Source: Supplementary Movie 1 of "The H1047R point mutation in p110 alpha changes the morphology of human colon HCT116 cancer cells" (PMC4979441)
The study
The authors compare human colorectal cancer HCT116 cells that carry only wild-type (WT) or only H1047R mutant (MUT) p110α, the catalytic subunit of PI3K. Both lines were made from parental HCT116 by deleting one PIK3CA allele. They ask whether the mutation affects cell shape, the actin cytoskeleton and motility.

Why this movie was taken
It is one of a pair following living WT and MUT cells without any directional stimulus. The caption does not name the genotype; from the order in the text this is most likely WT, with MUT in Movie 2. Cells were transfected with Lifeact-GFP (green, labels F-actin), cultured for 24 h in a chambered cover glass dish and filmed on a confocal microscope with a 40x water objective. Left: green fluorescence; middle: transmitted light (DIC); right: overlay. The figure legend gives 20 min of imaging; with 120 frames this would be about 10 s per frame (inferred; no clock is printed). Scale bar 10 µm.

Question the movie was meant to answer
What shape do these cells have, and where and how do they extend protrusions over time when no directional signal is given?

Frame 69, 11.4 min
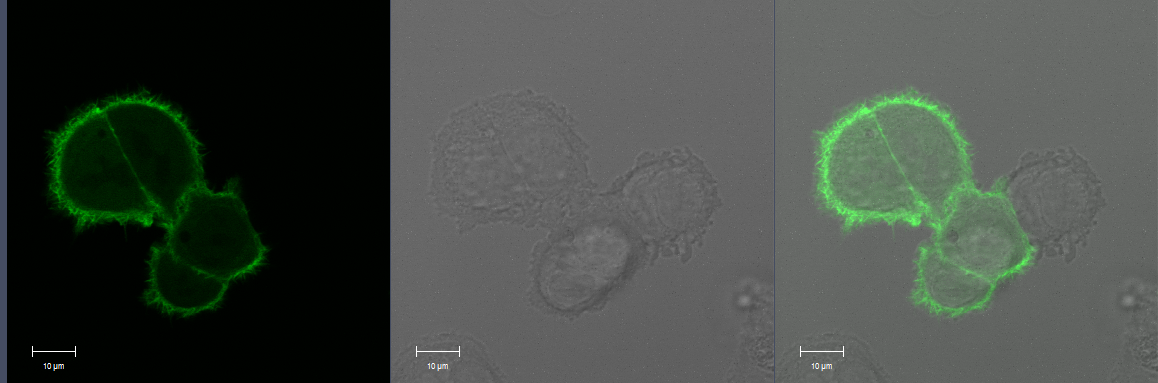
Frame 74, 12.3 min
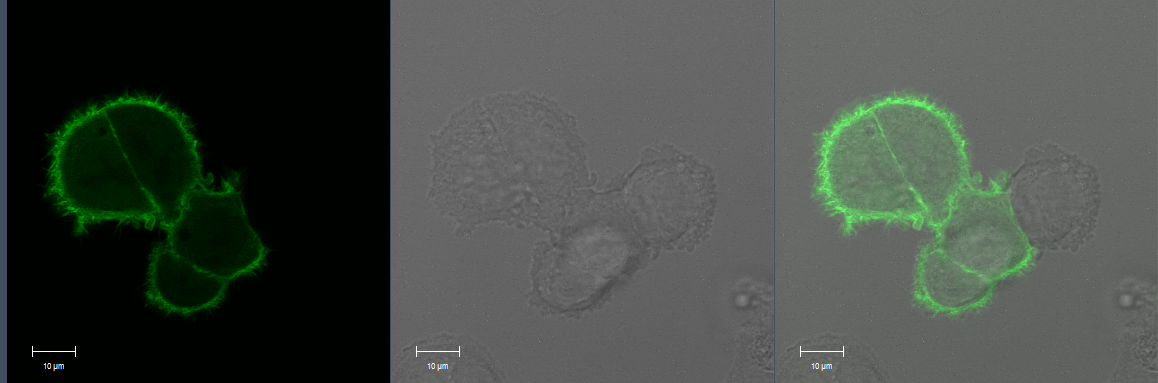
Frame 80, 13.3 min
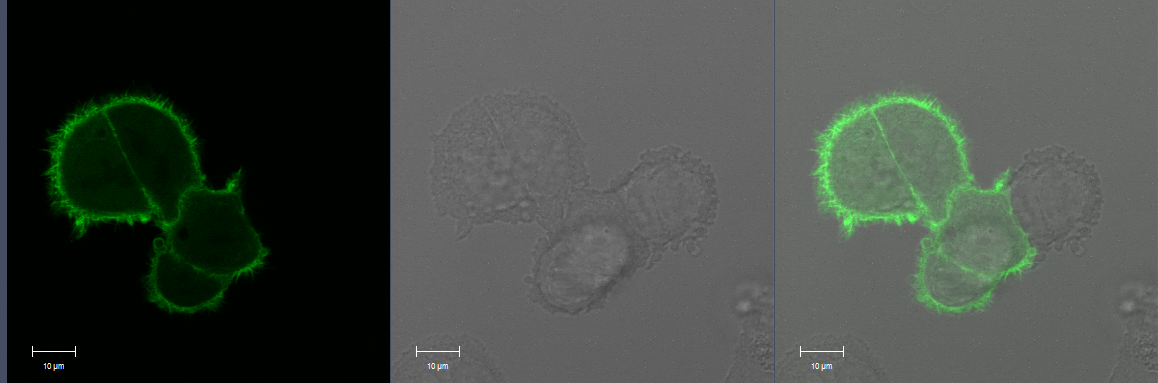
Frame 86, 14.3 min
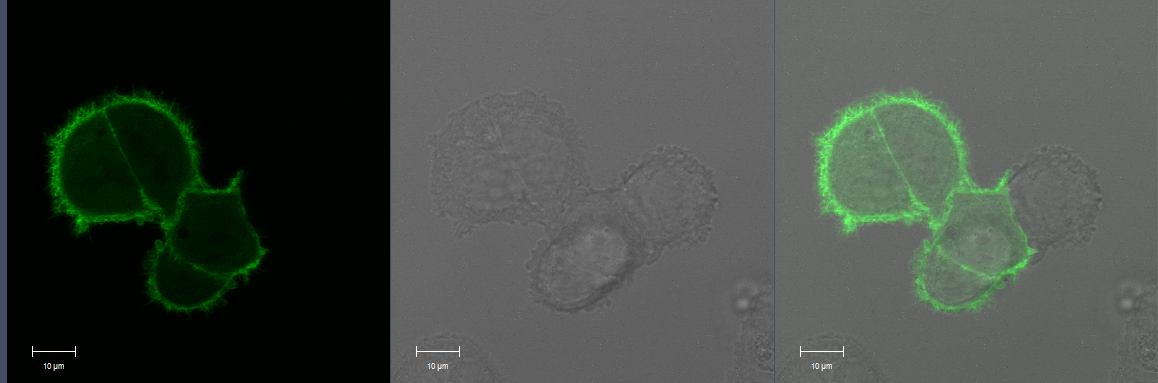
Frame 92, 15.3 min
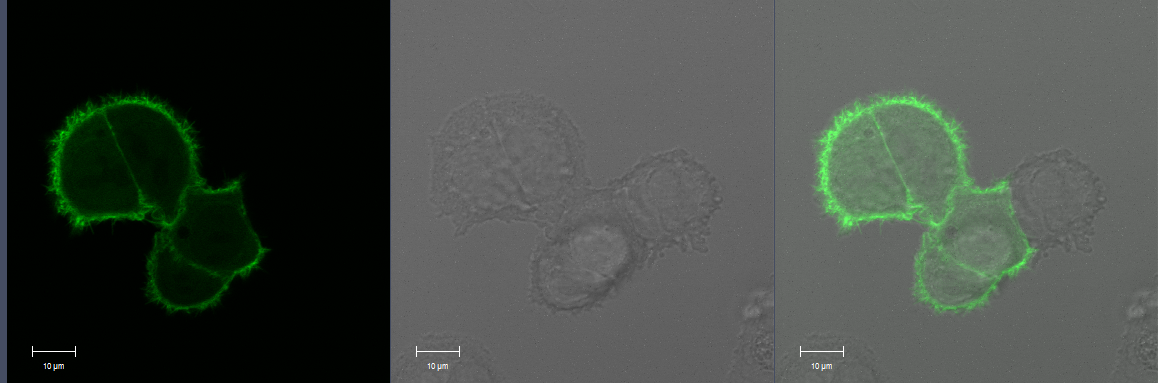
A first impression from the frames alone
Bleb-prone zone appears to travel along the small cell's free edge toward the contact. Frames: a bleb sits low on the free edge at 11.4-12.3 min. A rimmed loop lies further up by 13.6 min, further still at 14.3-14.8 min, and elongated loops reach the upper end at 15.3-16.0 min. The order suggests one weak patch of cortex moving roughly 10 µm in about 4 min, rather than blebs opening at random. Established: some blebbing cells show circus movements, in which a bleb or a cortical tear runs around the periphery. Inference: retraction and cortex rebuilding on one flank may tear or stress the cortex on the next. The notes treated these as separate blebs. A separate bleb at the contact end at 12.8-13.8 min does not fit a single wave, so chance order is possible.

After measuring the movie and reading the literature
Three neighbouring blebs open in order, once
On one flank of one small colon cancer cell, three neighbouring surface blisters opened one after another toward its cell contact, but the contact end was blistering anyway and no directed travel could be shown, so a moving weak patch is not established.

Rounded wild-type HCT116 cells in this movie carry filopodia and brief round blebs that start dim, gain an actin rim and retract. The first reader saw blebs climbing the free edge of the smallest cell and proposed a travelling weak patch.

The deciding test came out against travel. In an unrolled edge map without the two contact ends, a raised site is followed by a raised neighbour equally often toward and away from the contact (0.192 and 0.195, p of difference 0.53).

The blebs themselves are there, once, in 1 of 1 small cell. The lower flank blebs at frames 67-75 and again around 76, a site 3.3 µm higher at 80-83, and another 3.3 µm up at 86-92. The bulges are also plain in transmitted light, and each is a new dim bulge, not a loop sliding. Drift is at most 0.4 µm.

The path is 6.6 µm, not 10. The rest was gained by adding the contact end, which blebs from the first frames to the last, including before and during the run. The bleb the first reader set aside as an exception is usual there. Also, the second bleb at the lowest site spreads away from the contact, and the far side blebs at frames 84-88.

The order tests are mixed. One window, chosen after seeing the events, gives p = 0.02; others run from 0.003 to 0.63. Three sites alone fall in order one time in three. The large pair, 35 events, shows no ordered chain. The chain test is weak: an injected four-step wave reached only p = 0.058.

One measurement goes against fully independent blebs. Interior sites are linked in time with neighbours a few micrometres away more than in shuffled data, in both directions (p 0.002 and 0.001); the event count is weaker, 5 pairs against 2.7 (p 0.084). A local active spell, or undirected coupling, would give this.

My reading: undirected blebbing with one active spell on the flank, order by chance (about 65%, inference). A directed relay remains possible (about 22%). Cause is untested, since there is no membrane, myosin or Rho marker. The MUT movie lacks clear flank blebs and cannot test it.

The paper says only that WT protrusions 'seemed to be random', shows one still and fixed-cell roughness, and gives two durations, 20 and 10 min, so speeds are uncertain twofold. Blebbing in colon cancer cells is published (PMC5363831), and travelling cortical waves are published in other cells. Circus movements are remembered, not verified.

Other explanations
1. Local directed relay (partial circus movement): a retracting bleb weakens or stresses the next patch. For: new bulges appear beside the last one as it retracts (frames 79-80, 84-86), even 3.3 µm steps, some non-random local timing. Against: no direction, backward spread at site 1, two forward steps only, one run in 120 frames, none in the large pair. About 22%. 
2. A moving contraction or Rho wave, or a passing pressure rise. For: cortical waves are known in other cells. Against: no cortical wave was measured; the far side blebs at frames 84-88. About 8%. 
3. Artefact: drift is excluded at the size needed and DIC shows the blebs. A section effect (blebs entering the confocal plane late) could still alter onset order and was not testable in a single plane. About 5%.

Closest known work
Nearest opened: PMC5363831 (passages), human colon cancer LS174T cells forming blebs, AcGFP-actin every 20 s for 20 min, actin in expanding and retracting blebs. Same: the bleb cycle in colon cancer cells. Differs: the passages read say nothing on order around the edge. Left as new here: only one three-site run in one HCT116 cell, too little to claim. 
PMC5532237 (passages): bleb sites predicted from cell geometry in Dictyostelium; could explain fixed hot spots; nothing on successive sites in the passages. 
PMC8982894 (passages): cortical contraction waves travel around mouse blastomeres, period 80-150 s; not blebs. 
PMC11378911 (passages): pulsatile and propagating Rho activity with edge retraction, and Rho-driven blebbing in endothelial cells; no travelling blebs in the passages. 
PMC9337749 (bleb review, passages): no hit for circus movement. 
PMC2064524, PMC2242777: not in the open collection. Circus movements are recalled from memory; searches 16, 21 and 32 found no open paper on them, so that link is a lead, not tested.

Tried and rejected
Blank intensity kymograph (values discarded); box traces used instead. Drift by phase correlation first pinned by the scale bar, then failed, redone in a check. A regular clock at the contact end (14-17 frame spacing in the map) rejected: autocorrelation has no peak near 15. Whole-edge correlation away from the upper contact: unpredicted, and gone as a preference once both ends are removed. End excess of 17 of 27 weakens to 7 of 17 without the outermost columns. Not run: a membrane marker, more WT cells, a wave test with higher power; none is possible with these files.

